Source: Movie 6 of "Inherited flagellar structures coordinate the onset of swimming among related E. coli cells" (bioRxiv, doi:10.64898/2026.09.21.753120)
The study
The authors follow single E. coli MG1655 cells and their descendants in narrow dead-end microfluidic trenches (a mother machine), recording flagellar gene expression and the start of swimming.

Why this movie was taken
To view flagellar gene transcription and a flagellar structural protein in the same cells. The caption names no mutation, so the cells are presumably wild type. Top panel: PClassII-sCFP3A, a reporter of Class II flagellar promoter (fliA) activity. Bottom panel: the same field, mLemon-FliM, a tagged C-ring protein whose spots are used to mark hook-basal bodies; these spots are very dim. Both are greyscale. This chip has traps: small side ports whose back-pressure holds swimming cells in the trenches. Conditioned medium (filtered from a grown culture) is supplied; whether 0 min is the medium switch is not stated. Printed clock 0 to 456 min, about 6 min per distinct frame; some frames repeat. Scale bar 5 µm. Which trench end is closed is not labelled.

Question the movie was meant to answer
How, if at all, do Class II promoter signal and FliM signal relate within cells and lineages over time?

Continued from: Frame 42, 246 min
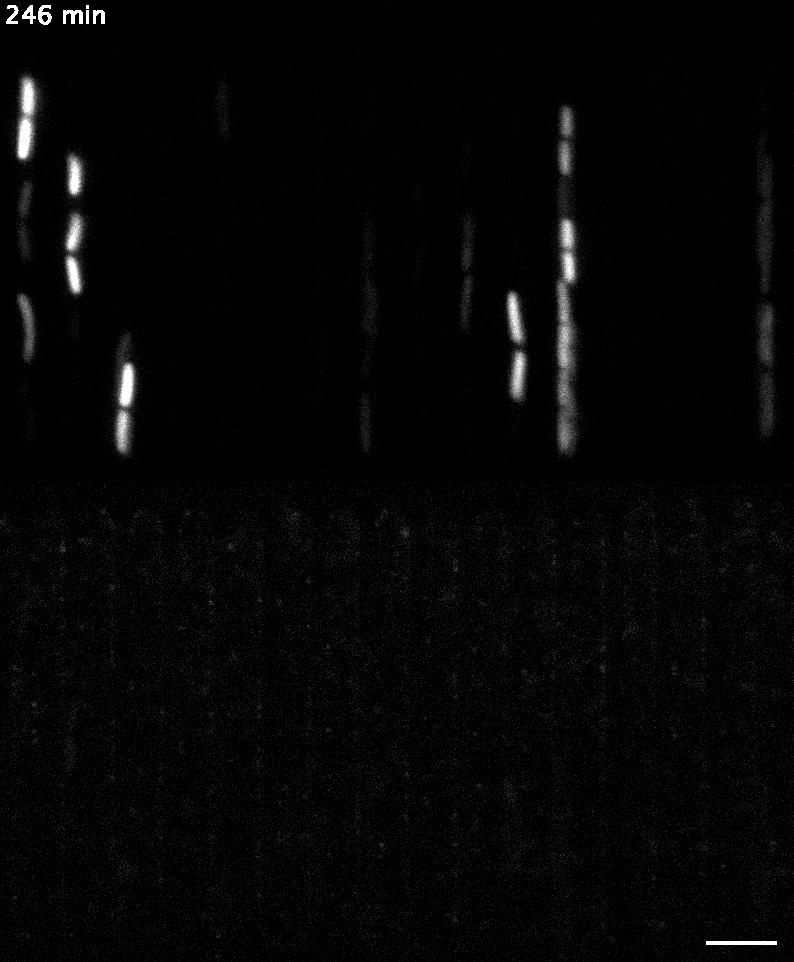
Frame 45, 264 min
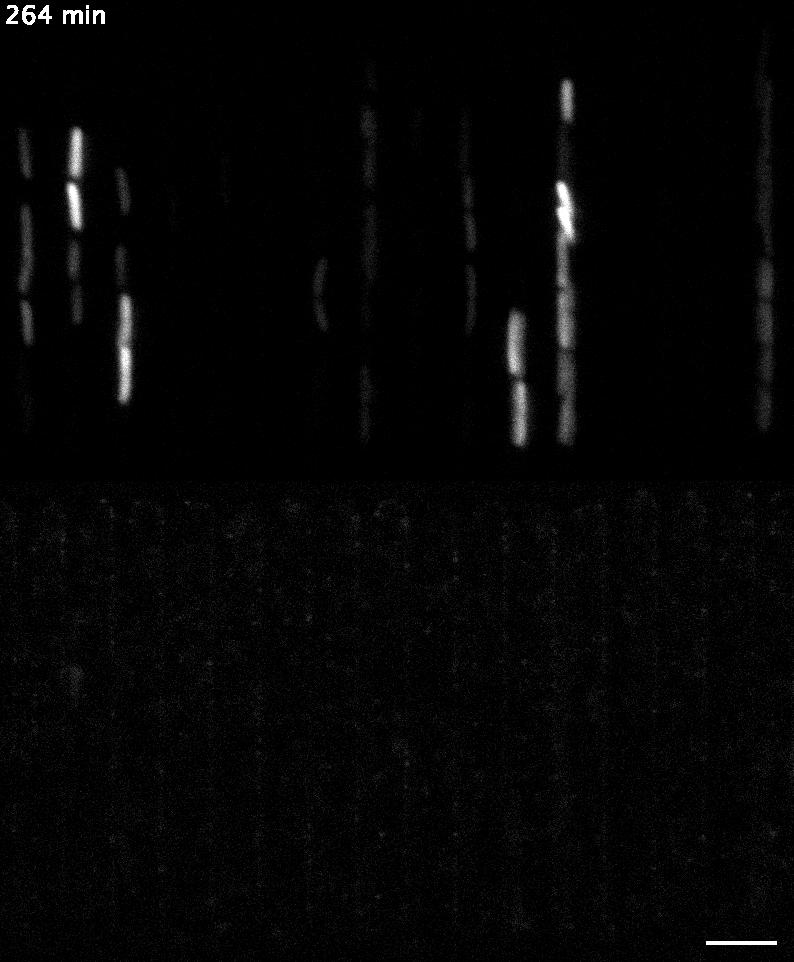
Two Class II-active daughters now move against the direction of growth, which strengthens the case for motility. The deep pair wedges side by side at 252 min, then lies about 4 µm deeper at 258 min, while the packed neighbouring trench barely shifts. Swimming against the trap is plausible, though flow remains possible. Both look dimmer and broader, so focus may explain part of the fall.

In the trench with three strong PClassII-sCFP3A cells, one is lost by 258 min. A faint mLemon-FliM patch stays with the innermost and moves outward with it. The equally saturated cell ahead has none resolved, so FliM again does not simply mirror CFP. Two cells behind gain weak CFP.

The closed-end sisters both dim, suggesting dilution is overtaking synthesis. The dimmer, inner at 246–258 min, is outer at 264 min; they may have swapped places, or focus changed.

Elsewhere, a near-dark cell brightens from 252 min and is constricting by 264 min, a fresh pulse. One trench's bright outletward pair leaves by 252 min, which is not shutdown.

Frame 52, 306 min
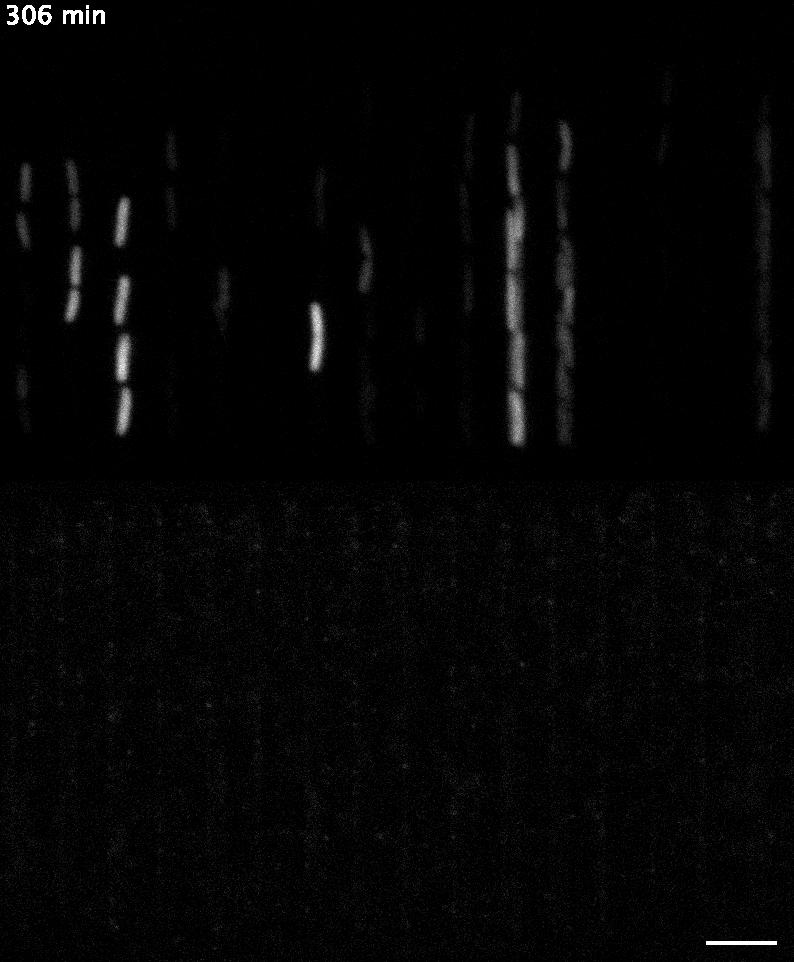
Class II activity is being sustained through division in the closed-end sisters. They become four cells by 288 min, all still strongly PClassII-sCFP3A positive at 306 min, so synthesis largely keeps pace with growth and my claim that dilution was overtaking it was premature. The outermost of the four then appears about 9 µm nearer the outlet at 300 min and 7–8 µm back inward at 306 min, while its relatives barely move. If it is the same cell, growth cannot explain the return; swimming against back-pressure is plausible, though flow is not excluded.

The formerly mobile deep pair instead grows into a packed column of about five bright cells. In the adjacent trench, growth steadily expels the bright wedged pair while remaining relatives dim.

A new pulse ignites in one deep cell, faint at 294 min and among the brightest by 306 min, probably an FlhDC burst, though focus may exaggerate it.

The mLemon-FliM patch seen at 264 min is no longer visible, and the other bright cells show at most haze, so strong Class II signal still does not predict visible FliM.

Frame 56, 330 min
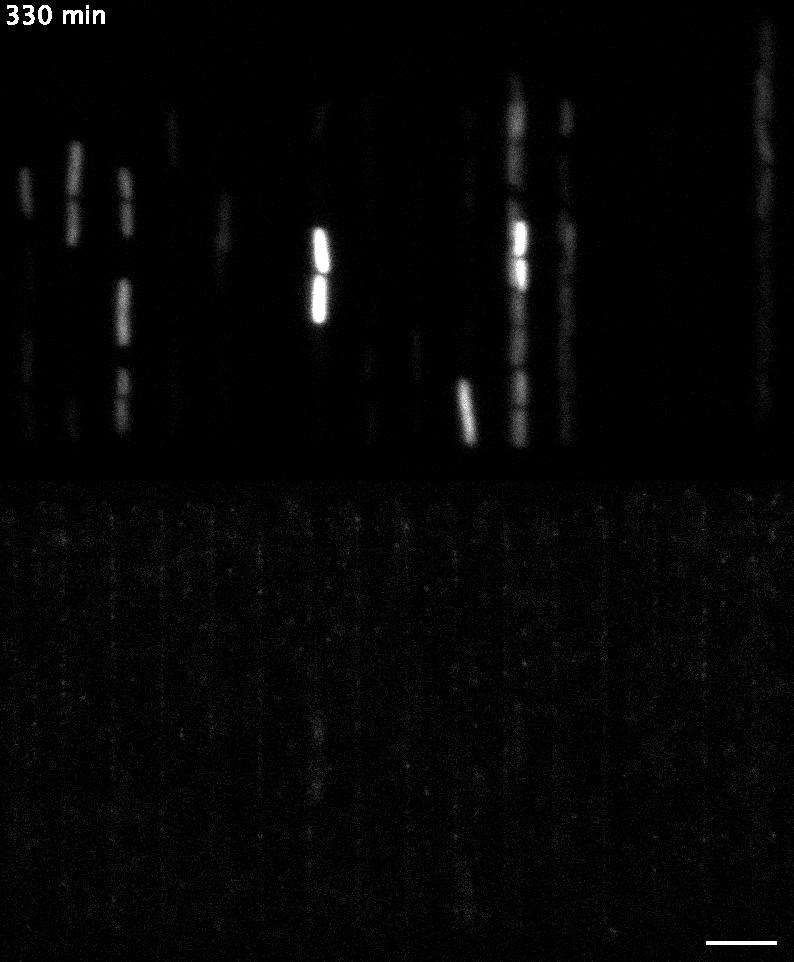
Fresh Class II bursts are starting in single cells, and one is now carried through division. The deep burst cell divides by 318 min, and both daughters grow even brighter in PClassII-sCFP3A, so synthesis clearly outpaces dilution. A near-dark closed-end cell in another trench rises steeply after 318 min. Inside the packed column, two adjacent sisters brighten into partial saturation by 330 min while relatives fade, so a lineage already on can pulse again, probably through renewed FlhDC activity.

The four closed-end sisters decline: one is lost by 318 min, and the rest dim as they grow and divide, so dilution now leads.

mLemon-FliM climbs with these bursts. Over the deep cell it is faint at 300–312 min, jumps by 318 min as the daughters form, stronger in the outer one, and then persists slightly weaker. Over the closed-end riser it grows in step with CFP, about threefold between 318 and 330 min. The column pair, less intensely lit than the deep pair, has only haze. This graded match fits FliM made along with other Class II products, but bleed-through would look similar at this stage, and no basal bodies resolve.

Elsewhere, a dim pair shoots about 8 µm outward within 6 min and is gone by 324 min, while cells behind stay put; swimming or flow fits, growth does not.

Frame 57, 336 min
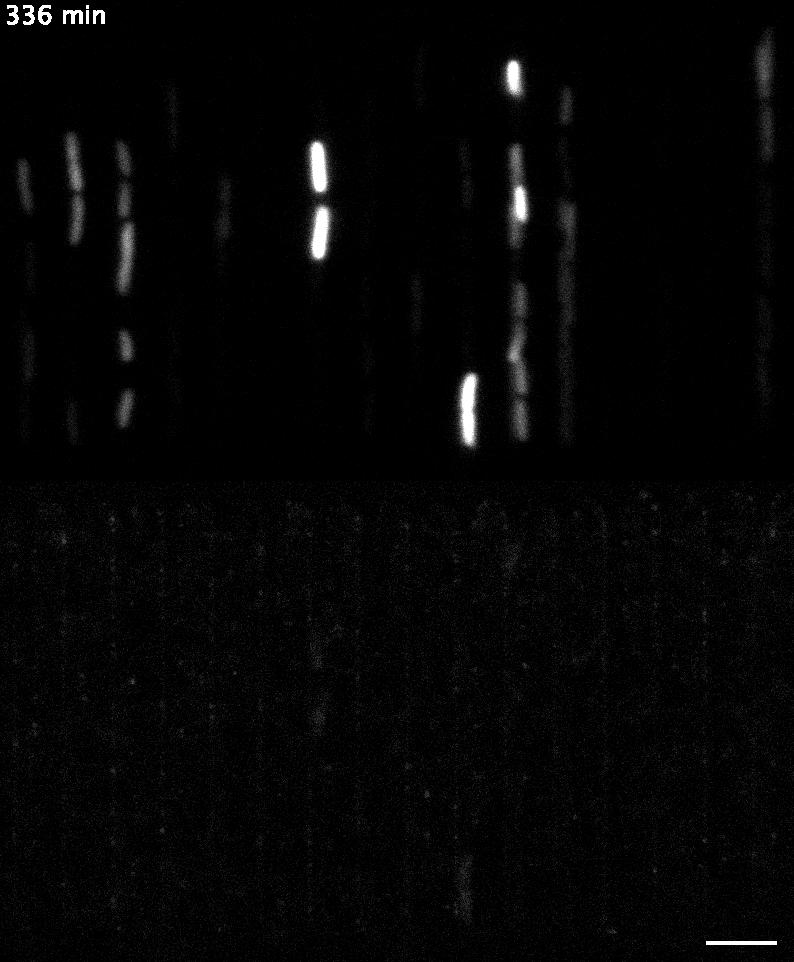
Class II expression continues in recent bursts, and some of the brightest cells are now on the move. The closed-end riser saturates in PClassII-sCFP3A within one interval, lengthens to about 5 µm and constricts at mid-cell. Its mLemon-FliM patch becomes clearer along the body, so FliM probably accumulates soon after promoter activation, though the parallel CFP rise leaves bleed-through possible.

The deep burst daughters travel 4–6 µm outward and part slightly, each keeping FliM haze. In the packed column, the saturated sisters separate: one lies about 11 µm farther out, with faint FliM haze now possibly visible, while the other lies beside dimmer relatives and the closed-end cells hardly move. Growth cannot spread sisters so fast; swimming, which also fits the loss of cells ahead, is plausible, but flow could do the same.

In another trench, a closed-end pair separates by about 2 µm. Unseen dark cells could contribute there. No basal-body spots resolve.

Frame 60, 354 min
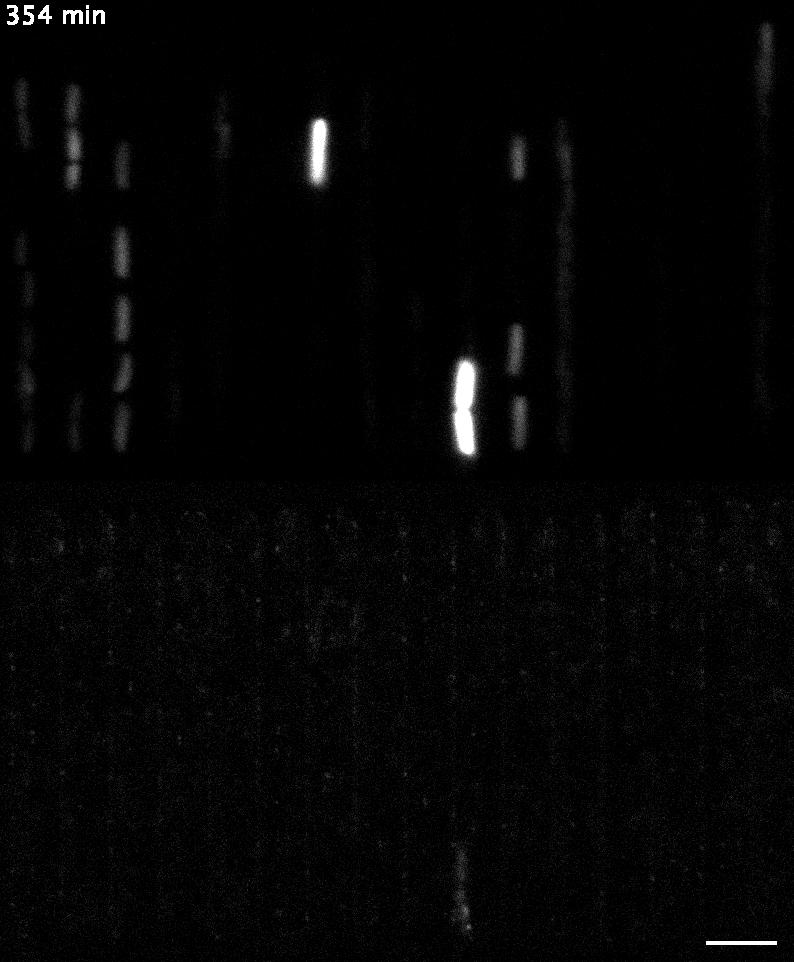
FliM is probably now assembling in the closed-end riser, about half an hour after its Class II burst began. The cell is now clearly two sisters, together growing from about 5 to 6.5 µm while both stay saturated in PClassII-sCFP3A. Their mLemon-FliM keeps climbing after the CFP core has saturated and turns from a smooth patch into uneven specks by 342–348 min. The two sisters hold similar total FliM at 354 min, matching their similar CFP glow, but the brightest specks crowd the innermost pole. That uneven arrangement is not shared by the CFP, so simple bleed-through is unlikely; the specks may be early C-rings, though they cannot be counted.

The packed column empties quickly. Both saturated sisters vanish by 342 min, too fast for dilution, while the closed-end relatives stay put. About three moderate cells remain, including a wedged closed-end pair that separates by 354 min. Departure by swimming is plausible, with flow as the alternative.

The deep burst daughters part at 348 min, one moving nearly 3 µm inward, against growth; by 354 min only one remains, its identity uncertain. Their FliM has faded to haze although their CFP remains saturated.

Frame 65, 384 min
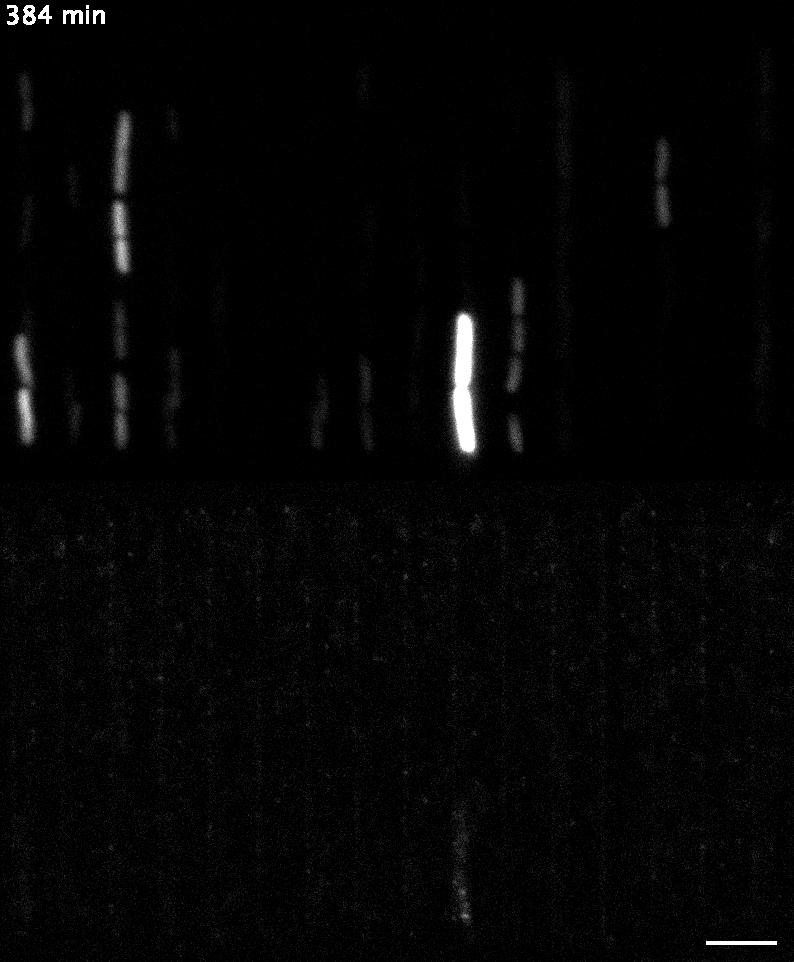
Class II expression and probable FliM assembly are both persisting through growth in the closed-end sisters. Together they lengthen from about 6.5 to 10 µm without dividing again, yet PClassII-sCFP3A stays saturated, so synthesis probably continues, although saturation could hide some dilution. mLemon-FliM grains extend through both bodies, strongest toward the innermost pole, and the innermost sister now carries about 1.5 times as much as the other although their CFP glow is similar. FliM is therefore probably shared or made unequally. The signal spreads with growth rather than clearly brightening, consistent with FliM production keeping pace.

The remaining deep burst cell moves about 3 µm inward by 360 min, then back outward while constricting into two. The pair advances about 6 µm by 372 min and is gone by 378 min. This reversal strengthens the motility reading, though flow remains possible; its FliM never exceeds haze.

New pulses start elsewhere: an outermost trench's closed-end pair brightens steadily from about 366 min, and a near-dark cell in another trench lights up and divides into matched daughters. Neither shows clear FliM yet, as expected while their Class II signal is still moderate.

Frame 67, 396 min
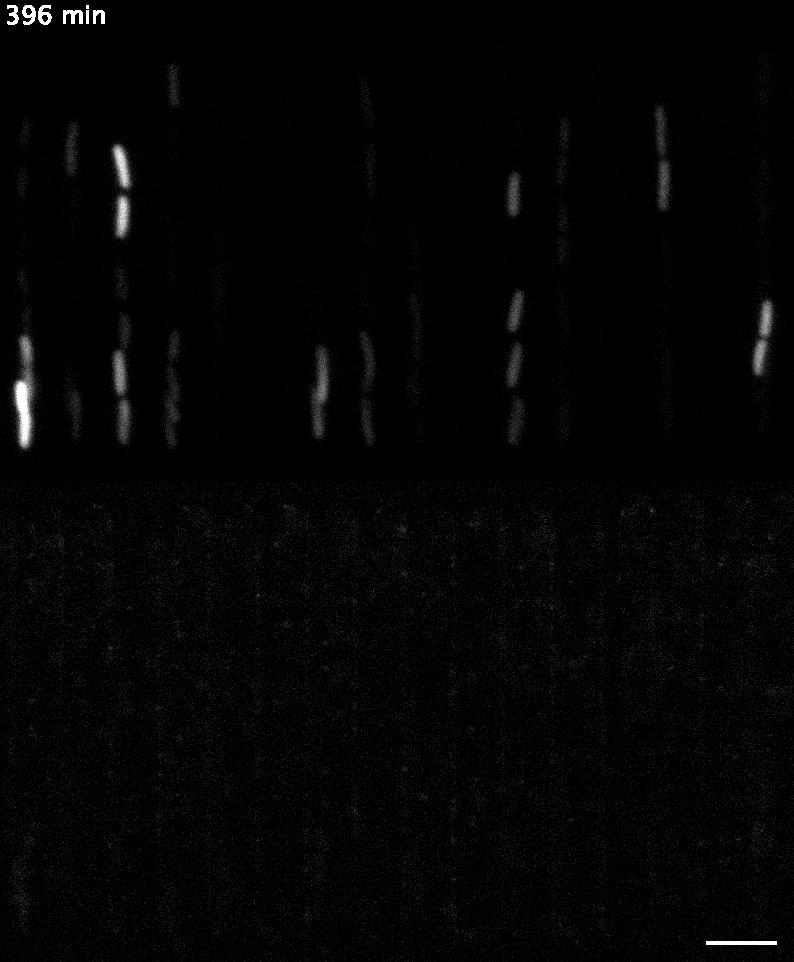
The strongest Class II and FliM sisters have now left together, taking their flagellar parts with them. At 390 min they still fill about 10.6 µm of the closed end, saturated with PClassII-sCFP3A and carrying grainy mLemon-FliM. By 396 min both signals are gone, far too fast for dilution or protein turnover. The innermost cell had nothing behind to push it and at least 20 µm to travel. Swimming out, roughly 40 min after FliM grains appeared, is plausible, though flow or lysis is not excluded.

Class II pulses continue elsewhere. In one outermost trench, the closed-end cell saturates while its partner dims, splitting a pair that had risen together, and FliM haze appears there. In the other outermost trench, a cell emerges by 390 min and is a bright pair at 396 min; arrival or refocusing may add to synthesis.

Two brightening closed-end relatives probably wedge side by side at 390 min, then stagger apart. Elsewhere, four bright cells become two as the outer pair leaves, which is not shutdown.

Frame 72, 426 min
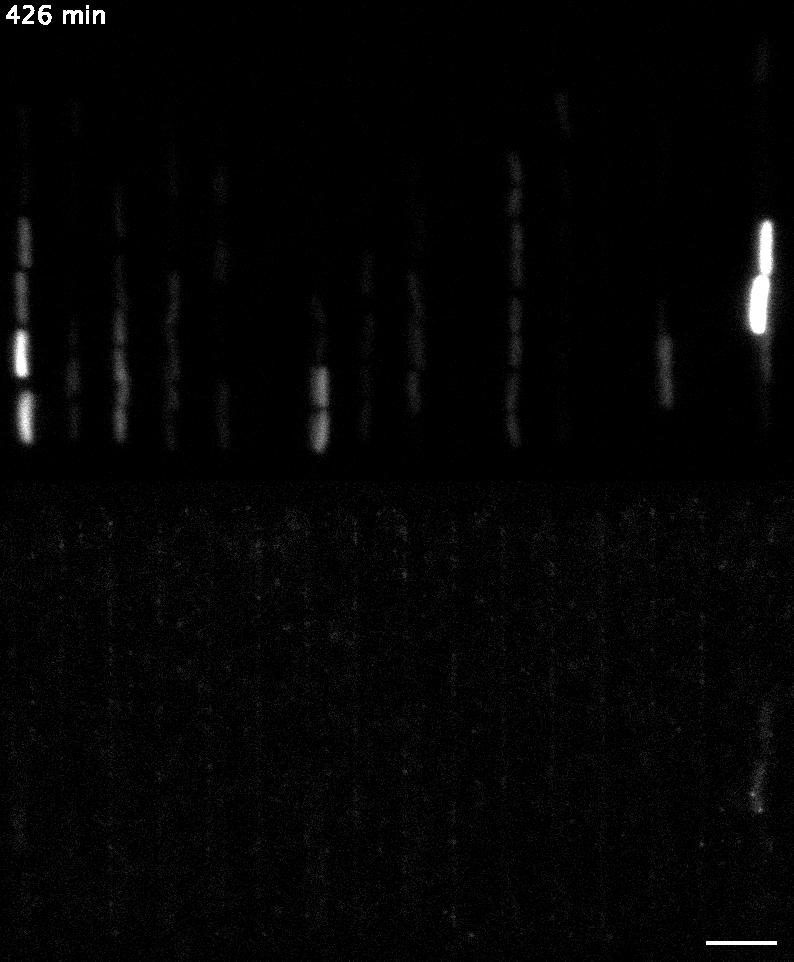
FliM is accumulating in a second lineage as its two sisters part ways in Class II activity. The bright pair in one outermost trench saturates in PClassII-sCFP3A by 408 min and lengthens from about 5.3 to 8 µm. Their mLemon-FliM rises with CFP and is equal between them at 402–408 min. From 414 min the inner sister gains both a broader CFP glow and more FliM, which becomes grainy toward its closed-end-facing pole, while the outer sister levels off. By 426 min it holds about 2.5 times the outer sister's FliM. Sisters born with matched signals can therefore separate within about 20 min, probably because the burst lasts longer in one. Bleed-through could add to the contrast but not to the grains.

In the opposite outermost trench, the saturated closed-end cell divides by 420 min into unequal daughters; faint FliM haze stays with the brighter, outer one.

One moderate cell moves about 5 µm outward by 402 min, then apparently 6 µm back by 408 min, which fits motility if matched correctly, with flow as the alternative. Its lineage then divides and dims by dilution. Elsewhere, a bright pair leaves one cell at a time, while a near-dark deep cell starts a fresh pulse by 414 min.

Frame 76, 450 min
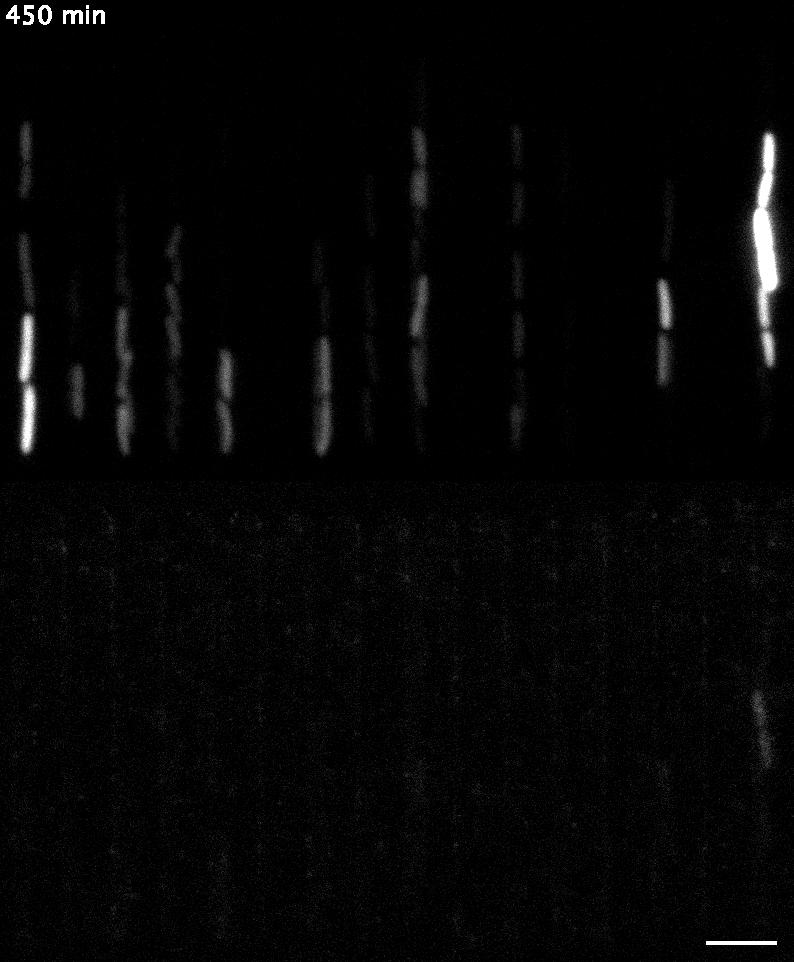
Class II activity is now spreading beyond the strongest lineage while its two founding sisters stay far apart. The outer sister divides by 450 min into two slim, still intense PClassII-sCFP3A cells whose mLemon-FliM fades to near nothing. The inner one lengthens from about 4 to nearly 6 µm undivided, with the broadest CFP glow and nearly all the visible FliM. Strong Class II activity and FliM thus stay coupled in one branch while growth dilutes the other. Its FliM shows bright specks through 444 min, then looks smoother at 450 min with a dip near mid-cell, so how much is assembled C-ring and how much free FliM or bleed-through is uncertain. The sisters advance only about 3 µm, explicable by growth behind them.

Their dim relative closer to the closed end brightens steeply and divides, as does a cell in the nearest lit trench, where the outer daughter becomes stronger. In another trench a dim closed-end cell forms a brighter pair while outward relatives leave. These are probably fresh bursts outpacing dilution.

In the opposite outermost trench, both daughters lengthen and converge in brightness, but the faint FliM haze fades, so FliM signal can fall while CFP remains high.

